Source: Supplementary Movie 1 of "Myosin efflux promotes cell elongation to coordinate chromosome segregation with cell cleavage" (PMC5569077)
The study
The authors film neural stem cells (neuroblasts) dividing in freshly dissected, slightly squashed third-instar Drosophila larval brains. A neuroblast divides asymmetrically into a large neuroblast and a small ganglion mother cell. They ask how chromatid segregation and cell cleavage are coordinated, including when chromatids trail behind because their arms are long or broken.

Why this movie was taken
It is the basic side-by-side comparison of two wild-type neuroblasts, with normal chromatids (left) and with trailing chromatids (right). Trailing chromatids were made with a compound chromosome or by cutting with the I-CreI enzyme; which was used here is not stated. Red is H2Az::mRFP (chromatin); grey is Sqh::GFP (myosin II regulatory light chain). Frames are maximum projections of 12 to 20 planes 0.5 µm apart, taken every 20 s. Each panel has its own clock (min:s); 0:00 is anaphase onset. Both start at 00:20; in the last frame the left reads 08:40 and the right 13:40. No scale bar is given.

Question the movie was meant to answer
Where is myosin over time during division, what shape does the cell take, and do these differ between the two cells?

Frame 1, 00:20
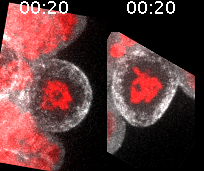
A Drosophila neuroblast at anaphase onset has two machines to coordinate: a spindle that pulls sister chromatids apart, seen here through H2Az on the chromatin, and a contractile actomyosin cortex, reported by the myosin light chain Sqh. In other work on neuroblasts, myosin covers the whole cortex at metaphase, then clears from the apical pole and later from the basal pole. It gathers at a basally shifted furrow, where Rho signalling from the spindle midzone drives ring constriction and leaves a large neuroblast and a small ganglion mother cell. The experiment asks whether chromatids that lag in the cleavage plane change where myosin goes and how the cell is shaped.

At 20 s, both cells are still in the pre-furrow state. Myosin lines much of each cortex without an equatorial band, though unevenly, and the cell interior around the chromosomes is darker. The left cell is nearly round, as expected under cortical tension; the right one tapers, probably partly because neighbours press on it. Each chromatin mass is still single, with a small central gap, so sister separation is not yet resolvable. In the right cell one chromatin arm projects from the mass, possibly the long chromatid that will trail, but only later segregation can show that.

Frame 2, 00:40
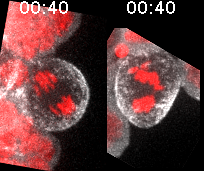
Both neuroblasts have moved into anaphase: with cohesin cleaved by separase (known from other work), kinetochore microtubules now pull the sister chromatids toward opposite poles. In 20 s each single H2Az mass has become two sets with a chromatin-poor midzone between them. In the left cell, the sets are nearly half a cell diameter apart, with short arms streaming behind toward the midzone, as expected when centromeres lead.

In the right cell, the sets are also separating, but the upper one is broad and ragged, and an arm at its edge reaches back toward the midzone with faint chromatin beyond it. This is a better candidate for a trailing chromatid than the arm I pointed out earlier, since chromatin there now lies on the poleward side.

The cortex lags behind the chromosomes: neither cell has a furrow or equatorial myosin band. In the right cell, Sqh has faded from a bright upper patch while staying strong around the lower end, possibly the start of polar clearing, though overlapping neighbours make this uncertain.

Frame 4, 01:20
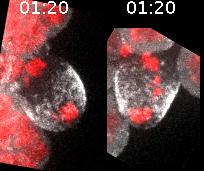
Both neuroblasts are breaking the symmetry of their cortex while anaphase B-like separation continues. Sqh leaves the upper pole first, around the upper chromatin set, which strengthens my tentative reading of polar clearing and suggests that this pole is apical. By 01:20 Sqh is also thinning at the opposite tip, leaving a broad band on both flanks, displaced toward the lower, presumably basal pole. From other neuroblast work, apical release depends on polarity cues, and midzone Rho signalling then focuses myosin. Loss at the poles probably lets them soften and expand while the flanks stay tense. Neither cell has clearly furrowed yet.

The right cell now clearly has trailing chromatids: the arm has stretched behind the compacting upper set into separate-looking H2Az clumps, the lowest level with the myosin band. Thin chromatin or a tether could still link them. The left cell's short arms stay near their own sets. So far, trailing chromatin has not visibly prevented or delayed myosin redistribution.

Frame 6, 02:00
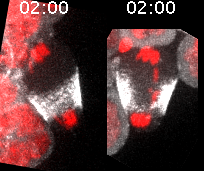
Both neuroblasts are now assembling the contractile machinery for cleavage: Sqh has left both poles and concentrated into a bright, basally displaced belt, with the lower chromatin set at or beyond its basal edge. The belt narrowed from both sides while brightening, which fits cortical flow from the poles (shown in other neuroblasts, PMC5680339) plus local Rho-driven recruitment, though these images cannot separate the two. The rounded flanks have straightened into a cone, probably because the belt is under tension while the cleared apical cortex yields; I see no deep furrow yet. The left belt crosses the cell and the right looks open in the middle, perhaps only because different cortex was captured in projection.

In the right cell, the trailing chromatin is parting into two pieces. A rod stays with the upper set, while the lower clump, within the belt's level, tapers toward the basal set; the gap between them was hardly resolvable before and is now clear. These are probably two sister arms, one trailing each set, though a thin thread could still join them. Myosin has still gathered on the left cell's schedule, so trailing chromatin does not visibly block this step.

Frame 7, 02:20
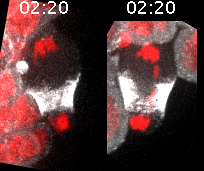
Ring constriction is beginning in the left neuroblast: the flanks under the Sqh belt, straight at 02:00, now curve inward, and the belt's basal end has narrowed slightly. Myosin is probably now pulling actin filaments past one another fast enough to draw in the membrane. Above the belt, the Sqh-poor apical cortex bows outward, as expected if the tense belt displaces cytoplasm into the softer, larger daughter.

The right neuroblast keeps concentrating myosin, but its flanks are only slightly curved and its basal end has hardly narrowed. With 20 s between frames, this could be ordinary variation or neighbour contact rather than a response to chromatin. Sqh now extends farther across the basal middle of its belt, supporting my view that the earlier opening did not mean a broken belt.

Its two trailing arms keep parting. The gap between them has roughly doubled since 02:00, mainly because the upper arm has drawn back to about the belt's apical edge, while the lower clump still overlaps the belt. Constriction may therefore begin with mainly the basal set's arm still in the cleavage plane.

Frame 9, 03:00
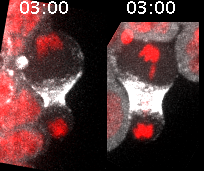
Both neuroblasts are now constricting, with actomyosin tension drawing the flanks inward and displaced cytoplasm probably inflating the Sqh-poor basal daughter. The left neck narrowed by about a third in 40 s. The right flanks are now clearly concave but enclose a wider neck, and Sqh spans its belt. The right cell is therefore cleaving around its chromatin, only somewhat behind the left.

In the left cell, Sqh has thinned along the belt's apical side while faint Sqh has returned to the apical daughter's lateral cortex. Myosin may be flowing outward from the ring, though local re-recruitment could look the same. The right apical cortex shows no clear equivalent yet.

The right cell's upper arm now ends just above the belt, so the chromatin still crossing the cleavage plane is probably the basal set's arm. Faint H2Az lies within the bright belt and reaches its basal edge, near the lower set. Strong Sqh hides any link that remains between the two arms.

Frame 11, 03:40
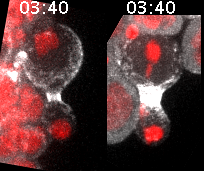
Myosin is now leaving both rings for the cortex of the large daughter while constriction continues. In the left neuroblast, Sqh first spread as a sheet over the cortex beside the ring, then reached most of the visible rim toward the apical pole as the belt shrank to a compact neck. This ring-to-pole order favours outward flow, which other neuroblasts show at this stage (PMC10238489), although a travelling wave of local activation could look the same here. The returning myosin probably stiffens the soft cortex.

The right neuroblast starts this later: scattered Sqh patches appear on its apical flanks only by 03:40, and its ring keeps a much larger pool. Its neck narrowed by roughly a third but remains nearly twice as wide as the left one, as known for rings with trailing chromatids (PMC10238489), though one cell cannot show the cause. Sqh also extends a little into both basal daughters.

Its upper arm still ends just above the ring. The lower arm now emerges below the belt as a faint strip pointing to the basal set, which strengthens the case for two sister arms. Its upper end still overlaps the belt's basal edge, so the neck is closing around it.

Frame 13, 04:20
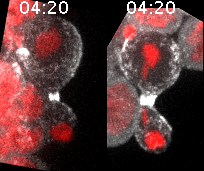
Ring closure and myosin release are proceeding together, and the right neuroblast is now going through the phase the left one entered earlier. Its neck narrowed by about a third as its ring shrank to a compact block. Sqh left the belt's apical edge, brightened on the adjacent flank, then covered most of the large daughter's cortex, again fitting outward flow. It also outlines the basal daughter, most strongly on its free side. In the left cell, the neck narrows more slowly, and cortical Sqh peaks near 04:00 and has only begun to fall.

The right cell's arms now lie on opposite sides of the ring, each pointing back toward its own set, which further supports two sister arms. The basal arm still abutted the ring at 04:00 and is just clear of it now. No H2Az is visible just above the ring, so the bulk chromatin appears to have cleared the closing neck, though a thin thread could remain.

The left cell's apical chromatin is larger and dimmer, probably decondensing as the nucleus re-forms; the right sets remain compact.

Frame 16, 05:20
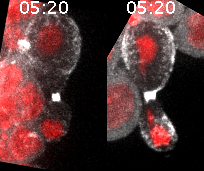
The large daughter in the right cell is elongating along the division axis, and lateral myosin is probably squeezing its girth. Sqh patches first condensed into a thick layer on both flanks. The cortex near the ring and around the apical pole then became relatively Sqh-poor, and the daughter went from nearly round to oval. Its basal daughter also lengthened, with Sqh clearing beside the ring. Flank contraction with softer ends would do this, though spindle elongation or neighbour pressure could contribute; in other neuroblasts with trailing chromatids, polar myosin reorganises into broad lateral rings that elongate the cell (PMC10238489).

Elongation probably helps clear the trailing chromatids: the basal arm now sits farther from the ring, while the apical arm is shortening into its set without its tip getting much farther away. The right ring keeps narrowing but remains wider than the left.

The left neuroblast reshapes less, mainly narrowing into a Sqh-poor shoulder near its ring. Its cortical Sqh is declining but still lines the flanks. Its apical chromatin continues to expand and dim; the right apical set is starting to do so.

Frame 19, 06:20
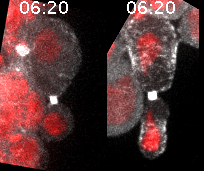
The right neuroblast's daughters are being squeezed by girdles of cortical myosin, while the left pair relaxes. In the right large daughter, Sqh forms transverse streaks by 05:40, probably circumferential actomyosin bundles. Its flanks then straighten and pinch in slightly below a broad apical shoulder. In the basal daughter, Sqh persists around the chromatin but leaves the ring-side cortex, which bulges by 06:20. Narrow myosin-rich girdles beside swollen Sqh-poor regions favour cortical contraction over spindle elongation alone, though neighbours may still shape the apical side.

The apical arm is merging into its set, forming a wedge whose tip stays clear of the ring. The basal arm has widened into a wedge continuous with its set, but its tip has hardly moved, so it is not yet being gathered in. The apical set is broadening and dimming, so nuclear re-formation has probably begun before its arm is fully absorbed; the basal set dims much less.

The left cell loses most cortical Sqh into a diffuse signal, and its shoulder fills out as both daughters round up. The right ring has nearly reached the left one's width, so its cortical activity now outlasts most visible constriction.

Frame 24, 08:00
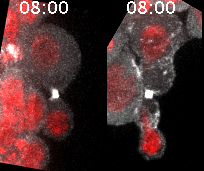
The right neuroblast's cortical myosin has become mobile, and the squeezed zone in both daughters now moves toward the ring. In the large daughter, Sqh gathers into a girdle around the tapered end of the chromatin, and its free flank then caves in there, where no neighbour presses. By 08:00 the apical lobe has lost most of its Sqh, while patches line the ring-side lobe. The basal daughter does the same: Sqh forms a waist between the chromatin mass and the ring-side bulge, then coats and narrows that bulge as the distal lobe rounds up. Cortical flow or a travelling wave of Rho activity could each explain this.

The squeeze probably pushes cytoplasm, and perhaps chromatin, away from the ring: the apical nucleus shifts poleward and rounds up, keeping a faint tail. In the basal daughter the chromatin mass also moves away from the ring, but the arm remains distinct, stretching through the waist.

The left daughters stay rounded with diffuse Sqh. Both rings remain compact, so a lingering ring alone does not account for the right cell's activity.

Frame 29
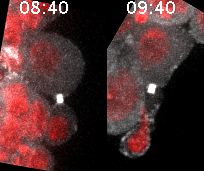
The right cell's large daughter is ending its squeeze, while its basal daughter keeps contracting around a chromatid that is still extended. In the large daughter, the indentation moves toward the ring and the ring-side lobe shrinks as the apical side widens. Sqh concentrates at that moving notch, forming a bright streak on the free flank at 09:00 to 09:20, then disperses as the flank straightens by 09:40. Myosin probably pushed the lobe's cytoplasm back into the main body, then lost Rho activation; the nucleus is now rounder, with only a faint tail.

In the basal daughter, Sqh fades from the ring-side bulge but strengthens around the distal lobe, ending brightest at its far pole. The arm's tip stays about as far from the ring, and the chromatin becomes a teardrop, so this squeeze has not yet gathered the arm in.

The left recording stops at 08:40, with the daughters rounded and Sqh mostly diffuse; it offers no later comparison.

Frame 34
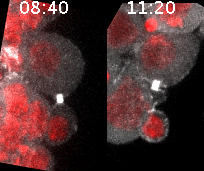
The right cell's basal daughter is drawing its chromatin mass up toward the tip of the trailing arm as its waist tightens. Sqh shifts from the distal pole to the waist, making a bright spot on the free flank by 10:20, then the waist narrows to a short Sqh-rich neck just above the chromatin. The daughter shortens and its distal lobe rounds up, closer to the ring. The arm thins and dims before the teardrop collapses into a nearly round mass between 11:00 and 11:20. The tip does not withdraw: a faint H2Az strand still links the mass to a patch beside the waist, at an unchanged distance from the ring, while the mass has moved about a quarter of the way to the ring. Contraction of the waist could draw the daughter up, and recoil or compaction of the arm could do the same.

The ring-side bulge shrinks but persists, poor in Sqh, so its contents are not fully recovered. The large daughter rounds outward with diffuse Sqh, and its nucleus enlarges and loses its tail, consistent with cortical relaxation and nuclear re-formation. It has relaxed before its sibling, perhaps because its nucleus re-formed first: in other neuroblasts, myosin leaves the cortex as the nuclear envelope reassembles (PMC10238489). The ring stays compact.

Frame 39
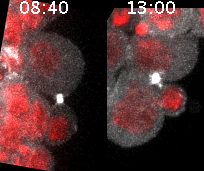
The right cell's basal daughter is now ending its contraction and rounding up. Its rim is still rich in Sqh at 11:40, then fades sharply by 12:00 to a weak, diffuse outline, as the large daughter's did earlier. The Sqh-rich waist becomes a small spot that moves up to the ring by 13:00 while the ring-side bulge collapses. The bulge's cytoplasm was probably recovered into the daughter as it drew closer to the ring, though the daughter also swings outward, perhaps pushed by the rounding neighbour.

The trailing arm remains a thin, curved tail joining the basal nucleus to a tip beside the neighbour, and is shorter at 13:00. The tip keeps its distance from the ring throughout; the nucleus has moved toward it, covering about a third of its distance to the ring. Myosin has thus left the cortex before the tail is fully absorbed, so complete retraction is not required for shutdown. Nuclear re-formation is another candidate signal, because the Rho activator Pebble is taken up into the nucleus at the end of division in other neuroblasts (PMC10238489).

The large daughter keeps diffuse Sqh and an expanded nucleus, and the ring stays compact.

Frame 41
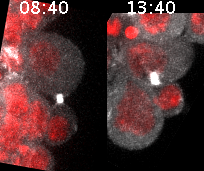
The right neuroblast is finishing its delayed exit from division, and its daughters now resemble the left pair. The small Sqh spot beside the ring merges with it by 13:20, leaving one slightly larger compact body by 13:40. This is probably the last remnant of the basal waist joining the midbody-like ring.

The basal tail shortens from a thin curved strand to a small nub while the cortical Sqh stays weak. Its end still lies about as far from the ring as before, so the nucleus is probably absorbing it by expansion or chromatin recoil rather than strong cortical squeezing. The nub shows that absorption is nearly, not fully, complete. The basal nucleus looks slightly larger and more mottled, perhaps starting to decondense. The large nucleus stays expanded and now abuts the ring in projection without a renewed myosin response, so closeness of chromatin to the ring does not by itself restart contraction at this stage.

Across the movie, both cells clear polar myosin, build a basal ring and briefly return myosin to the cortex. With trailing chromatids, that cortical phase is stronger and longer and deforms both daughters. It ends as each nucleus expands or rounds up, in the basal daughter before the arm is fully absorbed. One cell of each kind cannot prove that the chromatids cause it.

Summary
A dividing neuroblast coordinates a spindle that separates chromatids with an actomyosin cortex that cleaves the cell. Both cells separated their chromatids by 00:40. By 02:00 Sqh (myosin) had cleared from both poles into a basally displaced belt. Constriction was under way by 02:20 on the left and 03:00 on the right, producing a large and a small daughter. Sqh then spread from the ring onto the cortex, from about 03:00 on the left and 03:40 on the right. The left cell lost most of this pool by 06:20 and its daughters rounded up. In the right cell, two trailing arms, probably sisters, parted from about 02:00, and the basal one cleared the ring only by 04:20. Its cortical myosin then formed girdles that elongated and pinched both daughters, with the squeeze moving toward the ring. The large daughter relaxed around 09:40; the small one contracted until about 12:00. The basal arm had shrunk to a nub by 13:40, mainly because the nucleus moved up to the arm's tip, which stayed at a constant distance from the ring after 09:40. Myosin probably pushes cytoplasm, and perhaps chromatin, away from the ring early on and shortens the small daughter later.

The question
The movie answers the descriptive question clearly. In both cells myosin goes from the cortex (00:20) to a basal belt in a cone-shaped cell (02:00 to 02:20), then to the ring plus the daughter cortex (04:20). The left daughters deform little and are rounded with diffuse Sqh at 08:40. With trailing chromatids, cortical Sqh lasts several minutes longer and gathers into girdles, and both daughters elongate and pinch (05:20 to 09:40, the basal one until about 12:00) before rounding by 13:40. Belt assembly is similar, but the right ring is wider and reaches a given small width about one to one and a half minutes later. Whether trailing chromatids cause the difference, or the squeeze clears them, is only partly answered: there is one cell of each kind, neighbours touch both, and the chromatids leave the ring before the strongest squeezing. Later work reports that a Pebble-dependent outflow of myosin from the ring lets cells with trailing chromatids form lateral rings and elongate (PMC10238489). In the study's pbl mutant movie, a cell with trailing chromatids shows little cortical Sqh and rounded daughters, and its arms still reach toward the ring at 15:00.

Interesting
First, the right daughters relax separately: the large one by about 09:40, the small one by 12:00, while its tail was still present. Each cortex may respond to its own chromatin, or to its own nucleus re-forming and taking up Pebble. The left small daughter does not relax later than its sibling, so a fixed delay in small daughters is less likely. I am moderately sure of the timing, less of the cause. Cutting one arm by laser while imaging Pebble and a nuclear import reporter should show which event ends contraction.

Second, the squeezed zone travels toward the ring in both daughters (06:20 to 09:40), opposite to the earlier outward spread of myosin. This could be cortical flow or a wave of Rho activity. I am fairly sure of the movement, unsure of the mechanism. Photobleached stripes on Sqh and a Rho sensor would separate them.

Third, chromatin dims and expands later in the right cell: at 04:20 the left apical set is already diffuse and the right sets compact. Trailing chromatin may delay nuclear re-formation, as the caption of the study's nuclear-pore movie states for envelope reassembly, and this could prolong the myosin phase. Here it is one cell of each kind. A nuclear import reporter and lamin marker in many cells, including cells with myosin inhibited after ring closure, would test the order of cause.

